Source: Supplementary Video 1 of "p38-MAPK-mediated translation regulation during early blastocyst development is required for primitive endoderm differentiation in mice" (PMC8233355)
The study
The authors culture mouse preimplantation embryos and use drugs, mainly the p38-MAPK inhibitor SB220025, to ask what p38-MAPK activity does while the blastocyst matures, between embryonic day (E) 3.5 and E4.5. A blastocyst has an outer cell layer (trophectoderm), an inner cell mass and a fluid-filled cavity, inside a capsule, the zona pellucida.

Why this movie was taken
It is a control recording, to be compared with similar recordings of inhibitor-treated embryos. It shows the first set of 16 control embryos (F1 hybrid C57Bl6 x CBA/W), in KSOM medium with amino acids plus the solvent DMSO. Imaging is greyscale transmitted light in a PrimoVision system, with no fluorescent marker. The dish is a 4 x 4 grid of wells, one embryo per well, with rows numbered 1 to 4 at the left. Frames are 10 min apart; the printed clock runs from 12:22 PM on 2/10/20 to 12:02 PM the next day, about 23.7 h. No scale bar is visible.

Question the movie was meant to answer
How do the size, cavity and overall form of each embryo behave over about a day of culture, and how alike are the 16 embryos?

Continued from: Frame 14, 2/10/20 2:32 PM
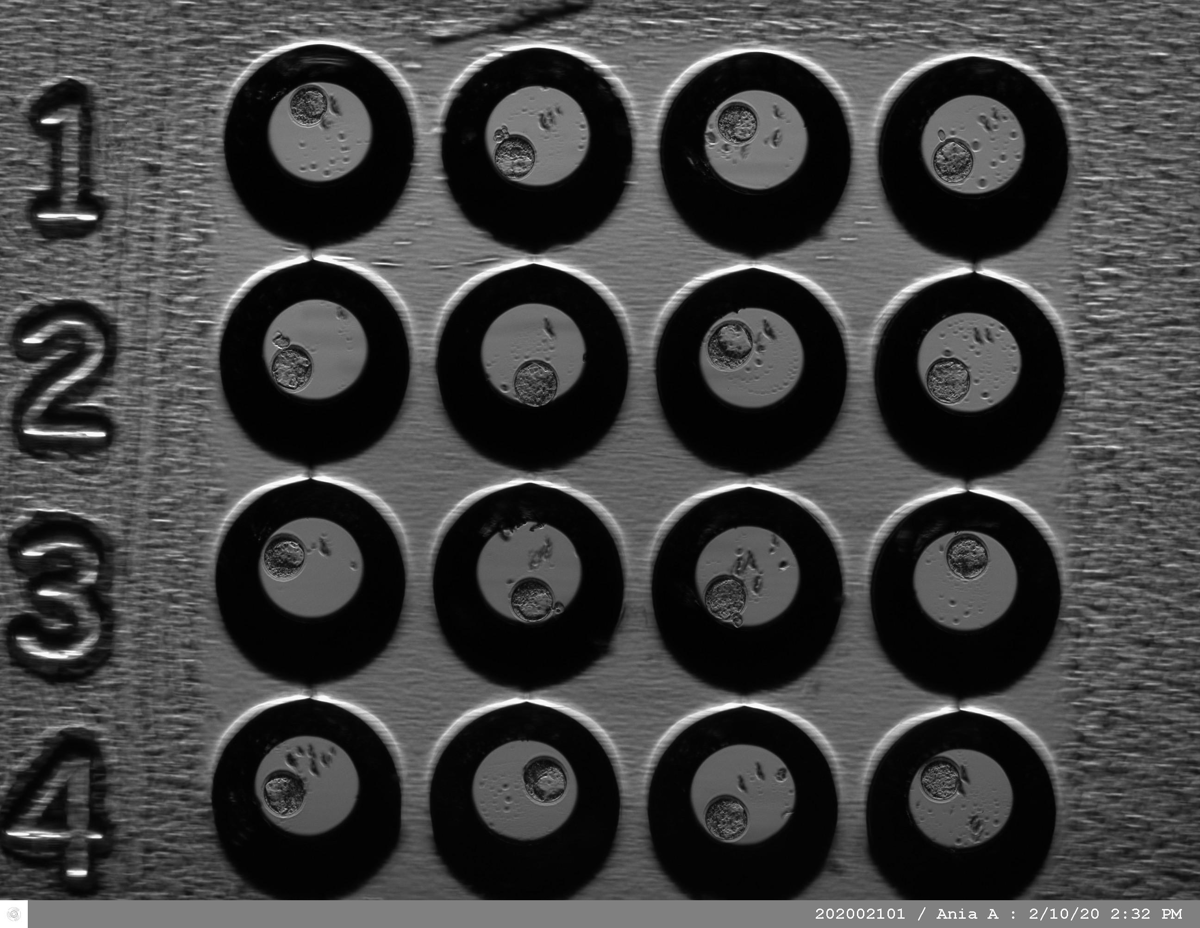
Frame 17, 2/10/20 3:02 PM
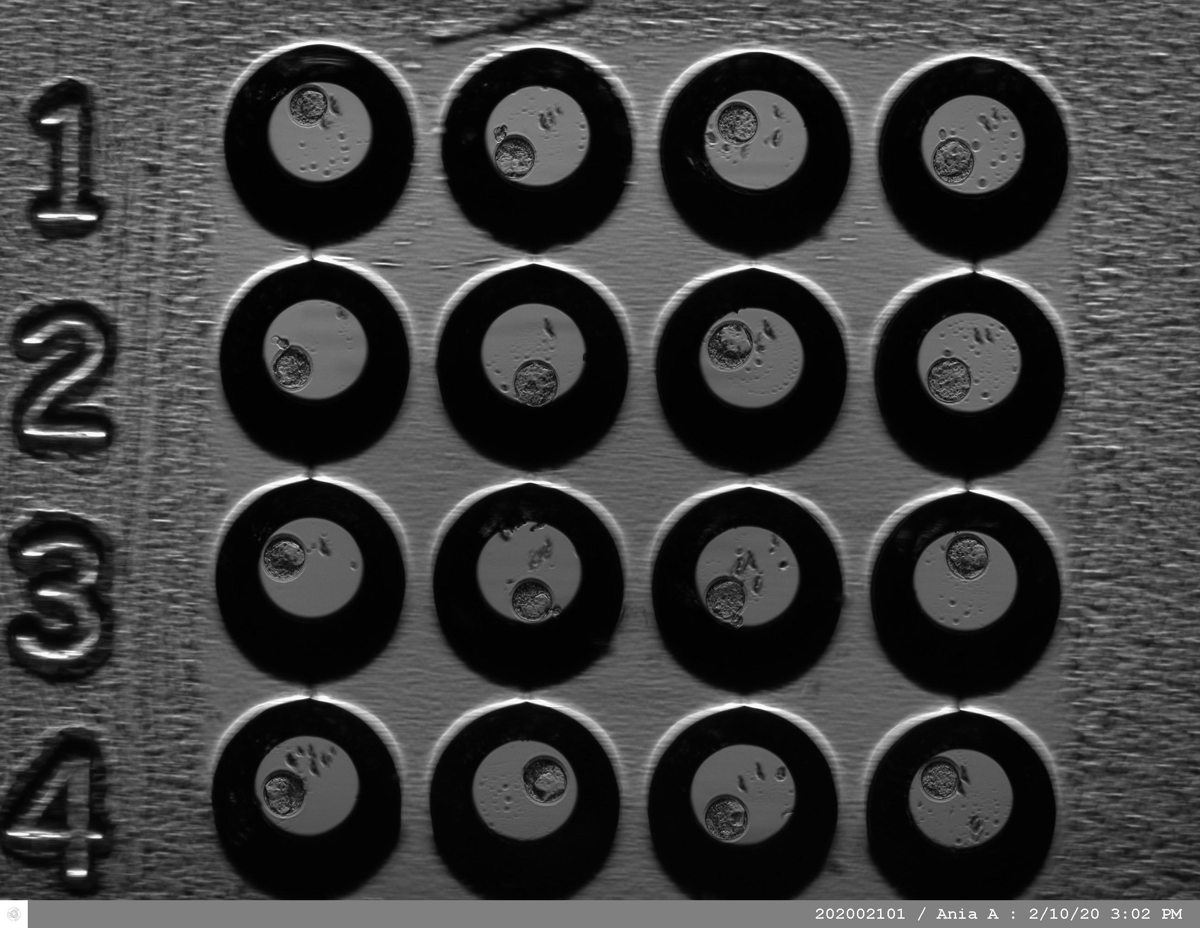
The first embryo of row 2 probably undergoes a small collapse. Its cells nearly fill the zona at 2:32 PM, draw inward by 2:42 PM and are still pulled back at 3:02 PM, about a tenth narrower, leaving a pale rim inside a capsule that has not shrunk to match. Loss this fast, with no clear refilling over the next 20 minutes, fits fluid leaking through a brief gap in the trophectoderm, perhaps helped by actomyosin contraction, while ion pumping restores volume more slowly. A clear round vesicle appears on its outgrowth over the same minutes, so some fluid or membrane may have moved out through the zona. Rounding up of the cells or a turn of the embryo remains possible.

Elsewhere the embryos are gaining volume. The cavity of the second embryo of row 4 enlarges further, the third of row 2 keeps its cavity, and the fourth embryos of rows 1 and 3 are now roughly a tenth wider than at the start. Expansion has therefore begun, unevenly, within the first three hours, while most of the cohort has still widened little.

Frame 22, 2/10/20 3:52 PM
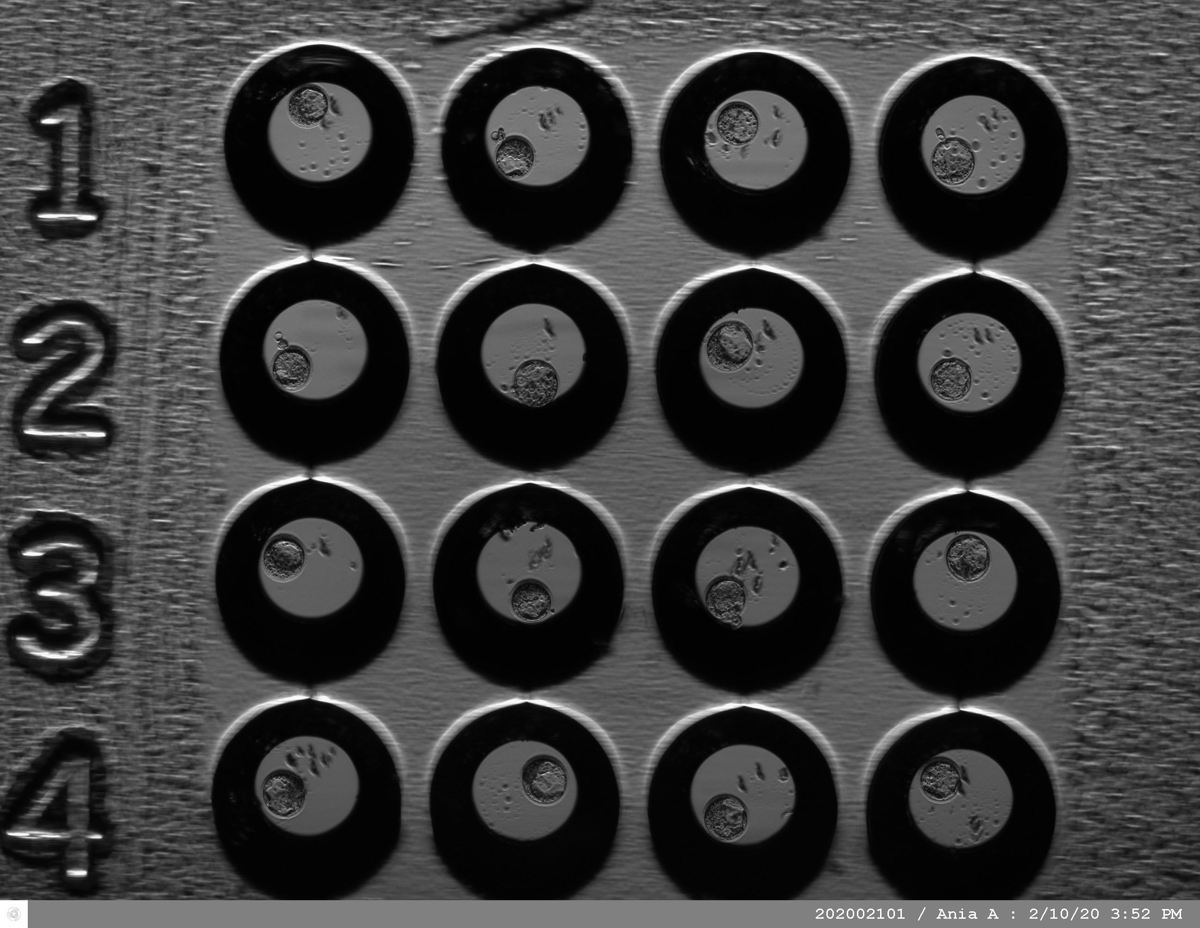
Some embryos lose early cavity volume while others keep filling. In the fourth embryo of row 2, the cells pull away from one side of the zona from about 3:12 PM and are compact by 3:52 PM. The second embryo of row 3 loses its pale region between about 3:12 and 3:42 PM and turns denser, and its outgrowth shrinks over the same time, as if both had lost pressure together. The first embryo of row 3 also looks more compact. Brief leaks through immature trophectoderm junctions, perhaps helped by actomyosin contraction, would let the cells draw inward without shrinking the capsule; cell rounding during division or a turn could look similar.

The first embryo of row 2 remains compact almost an hour after its apparent collapse, so any refilling is slow. By contrast, the second embryo of row 4 has its largest cavity so far, the third of row 2 keeps its clear region, and the fourth of row 1 widens further, its outgrowth still attached. At 3.5 hours a few embryos are a tenth to a fifth wider than at the start, and the cohort differs mainly in how well each embryo holds fluid.

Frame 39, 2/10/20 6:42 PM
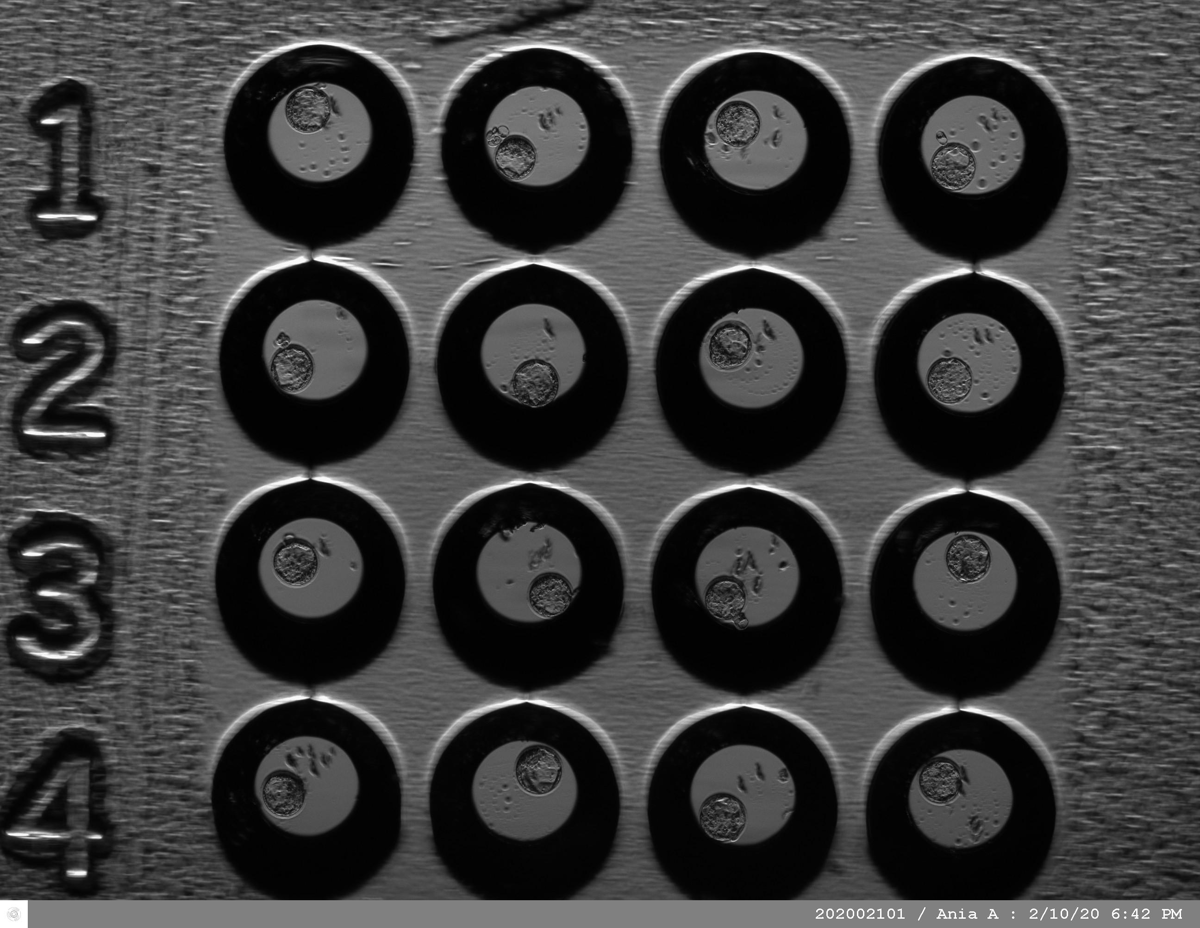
Expansion spreads through the cohort: over almost three hours many embryos widen, so their trophectoderm probably gains fluid faster than it loses it. The first embryo of row 2, compact at 3:52 PM, refills its zona and becomes slightly oval. The fourth of row 2 regains the volume it lost, and the first, third and fourth embryos of row 1 also end wider. The second of row 1 holds a large clear cavity, with its cells gathered to the other side.

Losses interrupt this. The second embryo of row 4 has a smaller cavity at about 4:12 PM and a large one again by 5:12 PM, so refilling can take about an hour. The third of row 2 still fills its zona at 5:42 PM, but by 6:12 PM its cells have drawn in and left a pale rim, and they remain compact; this is probably a partial collapse.

Outgrowth also continues. A small bud appears on the first embryo of row 3 at about 6:02 PM and is a round vesicle by 6:42 PM, while the outgrowths on the second and third of row 3, the first of row 2 and the second and fourth of row 1 persist. Growth from the zona edge makes debris unlikely; cell blebs or early herniation fit better.

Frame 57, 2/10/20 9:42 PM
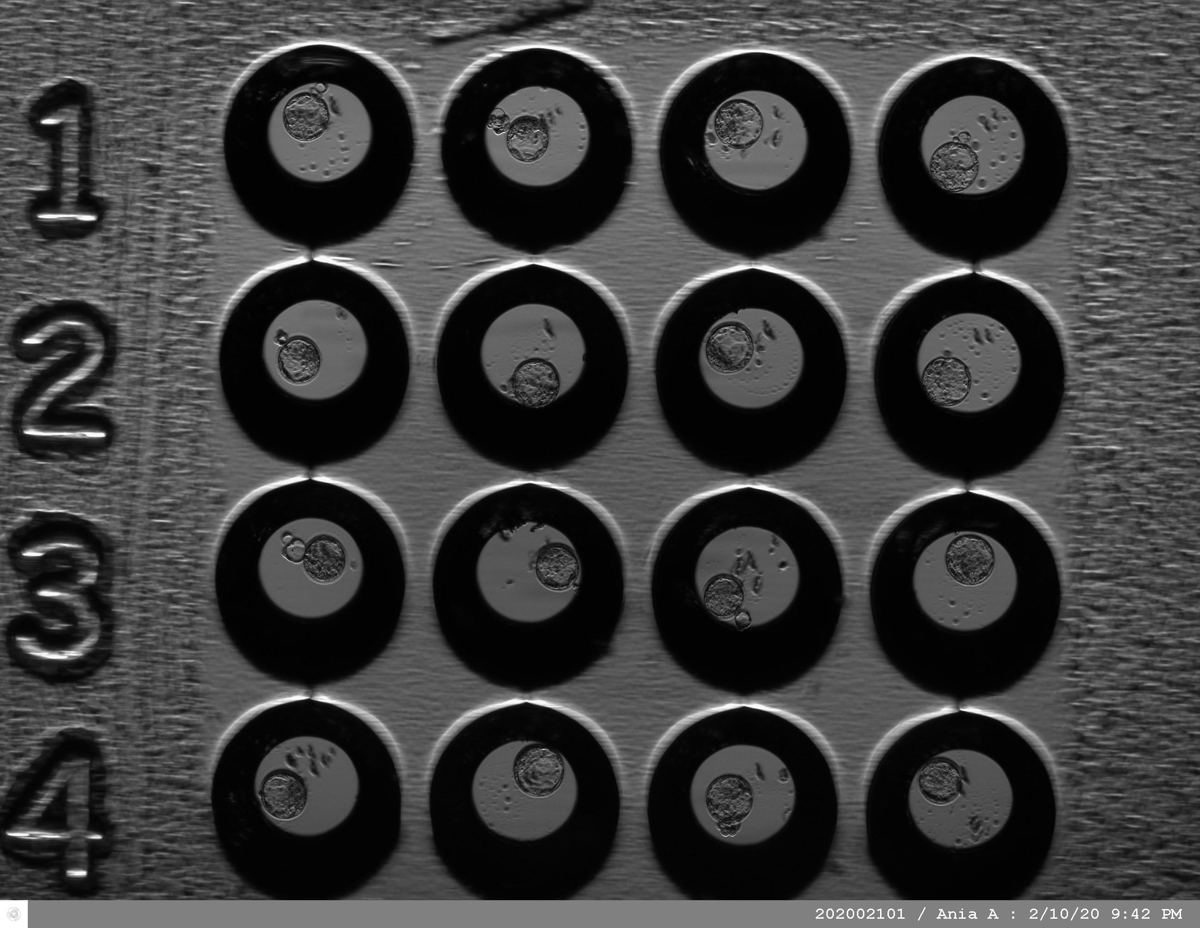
More embryos push material out through small openings in the zona. On the third embryo of row 4 a bulge begins at about 6:52 PM and becomes a lobed cluster; a vesicle appears on the first embryo of row 1 by about 7:12 PM; and a tiny bud is visible on the first of row 4 by 9:42 PM. Beside the first embryo of row 3, a second clear vesicle joins the first by about 7:32 PM and swells, while the embryo shifts away. The vesicle on the third of row 3 also enlarges from about 8:12 PM. In mouse embryos generally, trophectoderm outside the zona meets no resistance from it and can expand readily (PMC5383253), which would explain outgrowths that swell faster than their embryos; dying or extruded cells could look similar.

Expansion continues in the third and fourth embryos of row 1, the second and fourth of row 2, the fourth of row 3 and the second of row 4. The first of row 2 turns rather than collapses: at about 8:12 to 9:22 PM it rotates to show a second outgrowth, then rotates back and shows the same oval outline and pale cavity as before. The cohort's forms are diverging, yet no embryo has fully hatched.

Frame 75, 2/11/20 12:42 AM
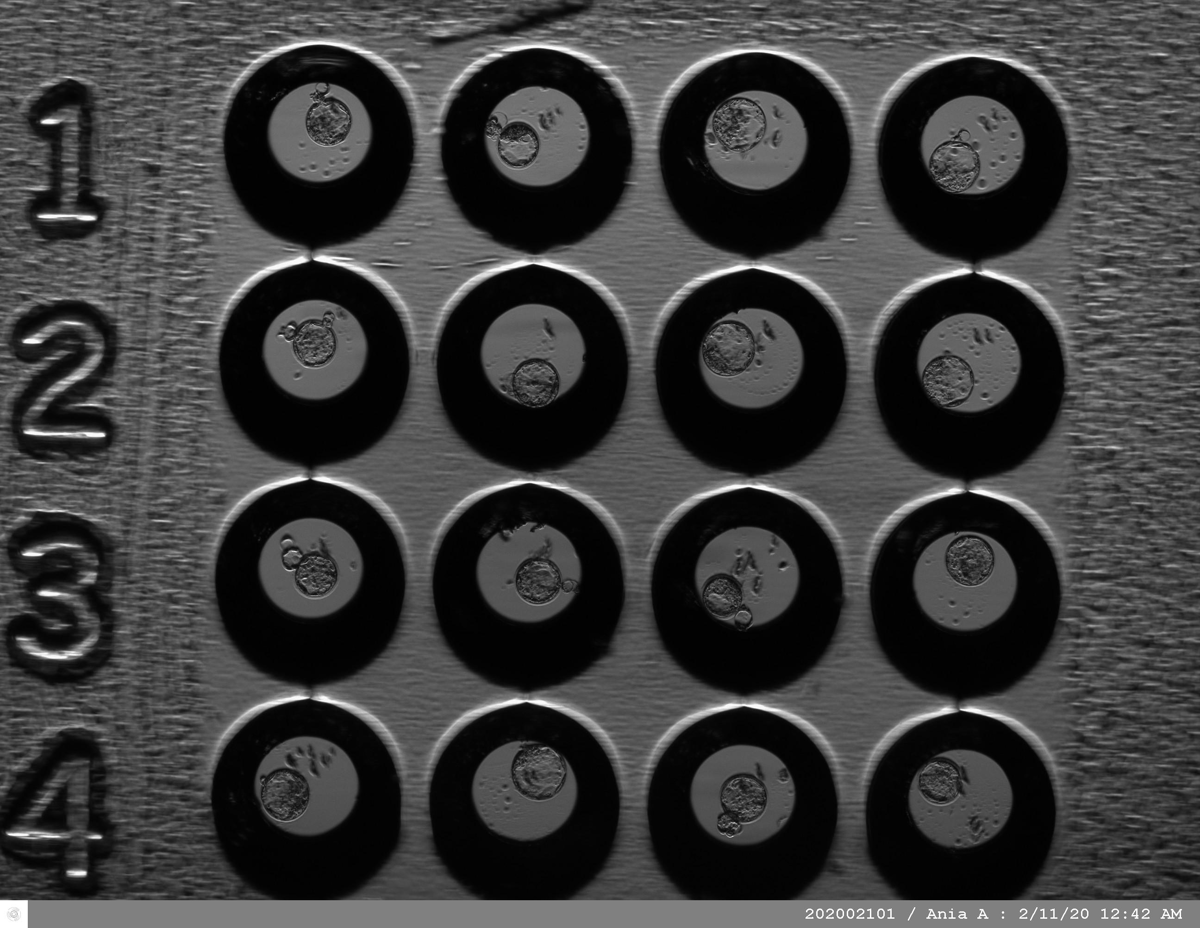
The cohort now separates by how far each embryo expands, and outgrowth does not always prevent expansion. The third embryos of rows 1 and 2, the fourth of row 2 and the second of row 4 widen further, so their trophectoderm is still gaining fluid on balance; the fourth of row 1 stays wide despite its outgrowth. The third of row 3 and first of row 3, whose outgrowths are large, hardly widen.

The second embryo of row 1 shows its large cavity clearly, with its cells gathered into a cap at one side, yet it scarcely enlarges. The clear side changes direction as the whole embryo drifts and returns between about 11:12 PM and 12:12 AM, so the embryo is turning, and cavity visibility depends partly on viewing angle.

Beside the first embryo of row 3, the outgrowth fills into a large clear sac by 11:12 PM and has shrunk to a small vesicle by 12:12 AM, as the embryo moves back toward it. The herniated part probably holds its own fluid and loses it suddenly, as described for hatching mouse blastocysts (PMC5383253). The first of row 2 again rotates both outgrowths into view by 11:12 PM. A small outgrowth on the first of row 4 becomes distinct. No embryo has fully hatched.

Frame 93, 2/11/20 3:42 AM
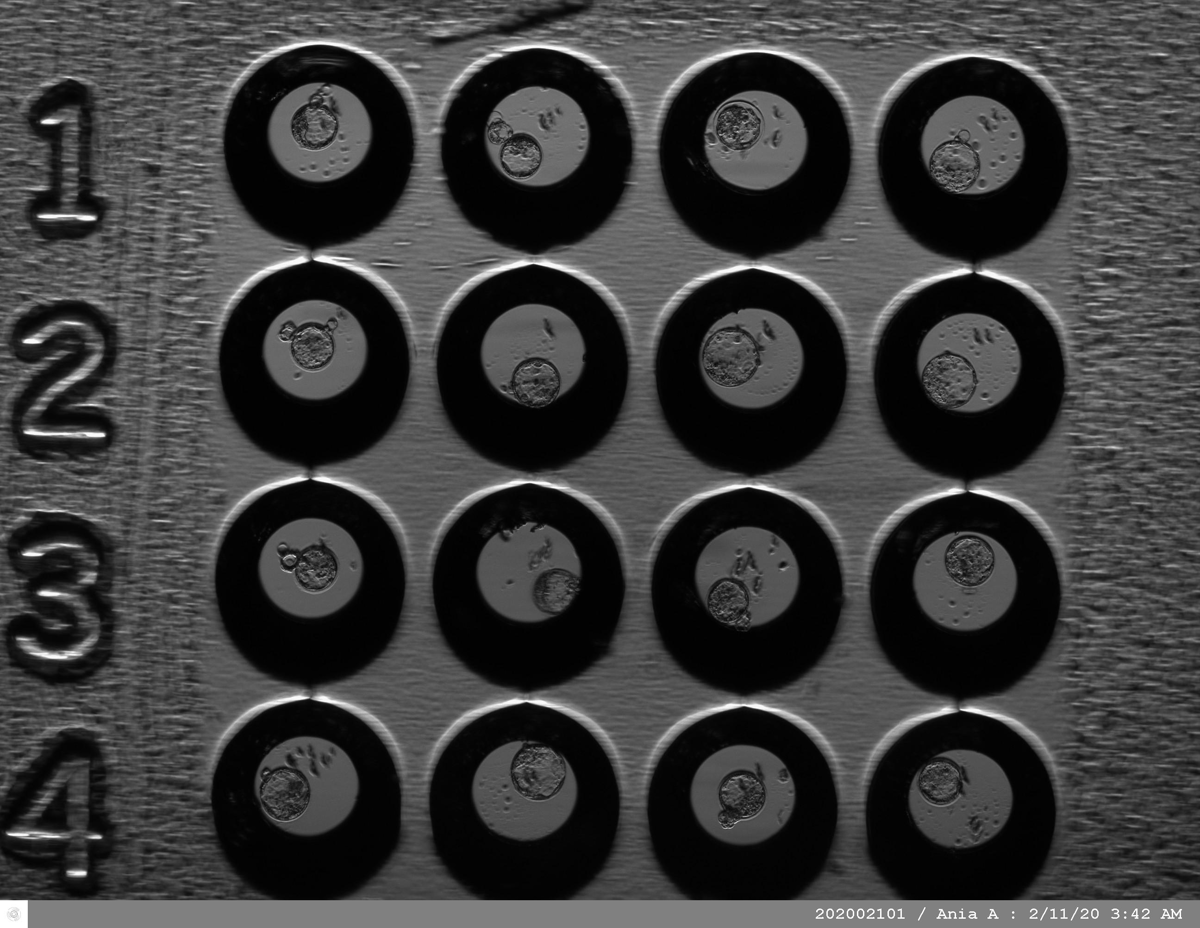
The third embryo of row 1 undergoes the clearest collapse so far. It fills its widened zona at 2:42 AM, and ten minutes later its cells form a granular ball about a quarter narrower, leaving a pale gap inside a capsule that is still large. Because the zona has not shrunk with the cells at that moment, fluid loss is much more likely than rotation. A transient break in the stretched trophectoderm's seal, perhaps helped by actomyosin contraction, probably let out more than half of the embryo's volume within those minutes. By 3:42 AM the cells have begun to spread again and the gap is narrower.

The first embryo of row 1 instead reveals a large clear cavity from about 3:02 AM, with its cells gathered on one side, while its outline keeps filling the zona; a turn, or further filling, explains this better than collapse. The third of row 2 widens further, so it is still retaining fluid.

Outgrowths change too. The cluster beside the third of row 4 shrinks abruptly between 2:52 and 3:02 AM, probably deflating, while the one beside the second of row 1 grows into a rounded, cell-like cluster with the main cavity still intact, which favours gradual herniation. No embryo has fully hatched.

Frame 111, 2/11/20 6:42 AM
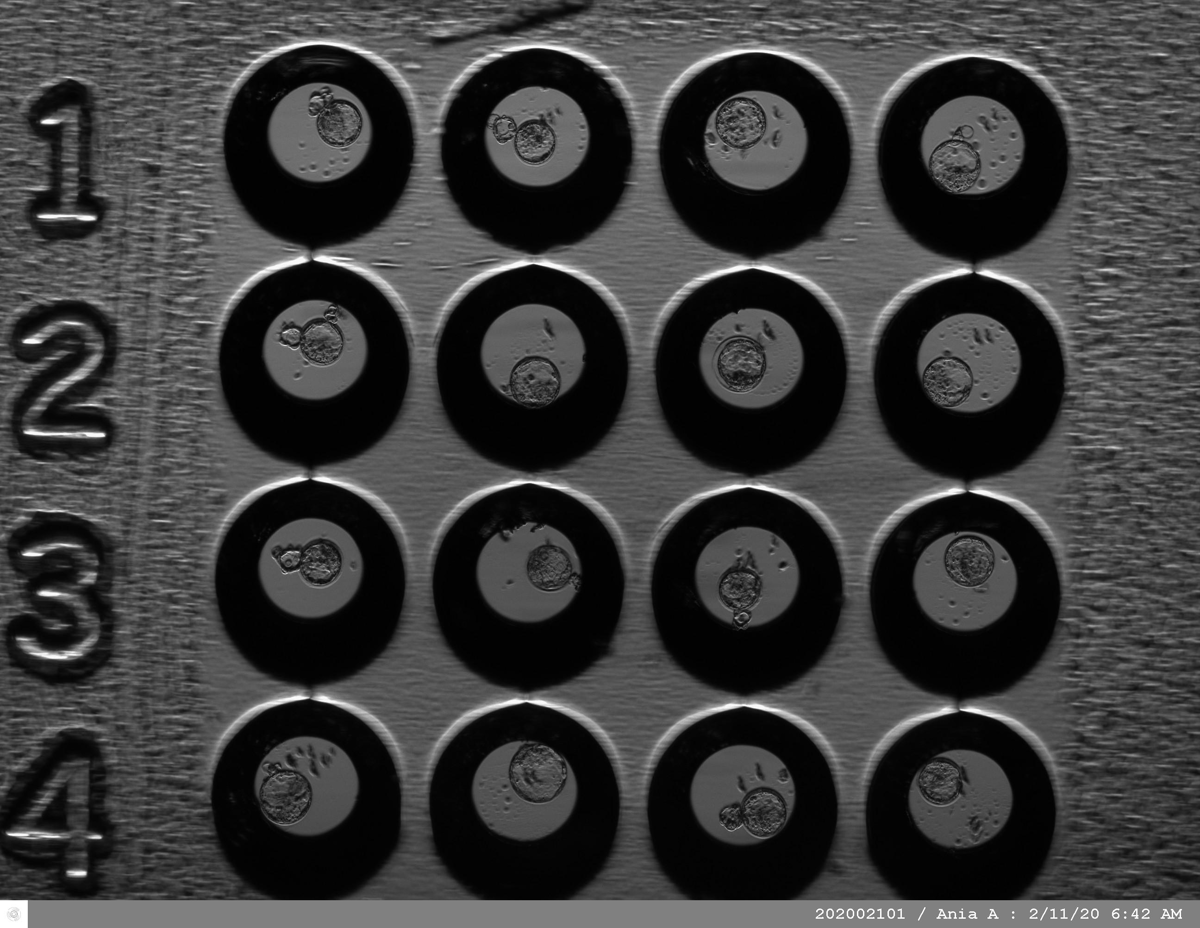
The trophectoderm shows both sides of the collapse and refill cycle. The cells of the third embryo of row 1 spread until the gap beneath the zona closes at about 5:12 AM, so its epithelium probably resealed. The embryo then measures only about 85 per cent of its width before collapse: the capsule has narrowed to meet the cells, which suggests that a stretched zona partly recoils once pressure falls, and full refilling will take longer.

Three others lose volume. The third embryo of row 4 draws in from its zona at about 4:12 AM and fills it again by about 5:22 AM. The fourth of row 2 contracts within ten minutes, between 5:02 and 5:12 AM, and recovers only slightly. The third of row 2, among the most expanded, is full until 5:52 AM, partly shrunken at 6:02 AM and compact at 6:12 AM, with a pale rim beneath its zona and the dense inner cells still gathered at one side of the remaining cavity. The capsule narrows here too.

The second embryo of row 1 loses its broad clear cavity from view from about 5:02 AM, through turning or partial deflation. Outgrowths persist on many embryos, including a small one on the first of row 4; no embryo has fully hatched.

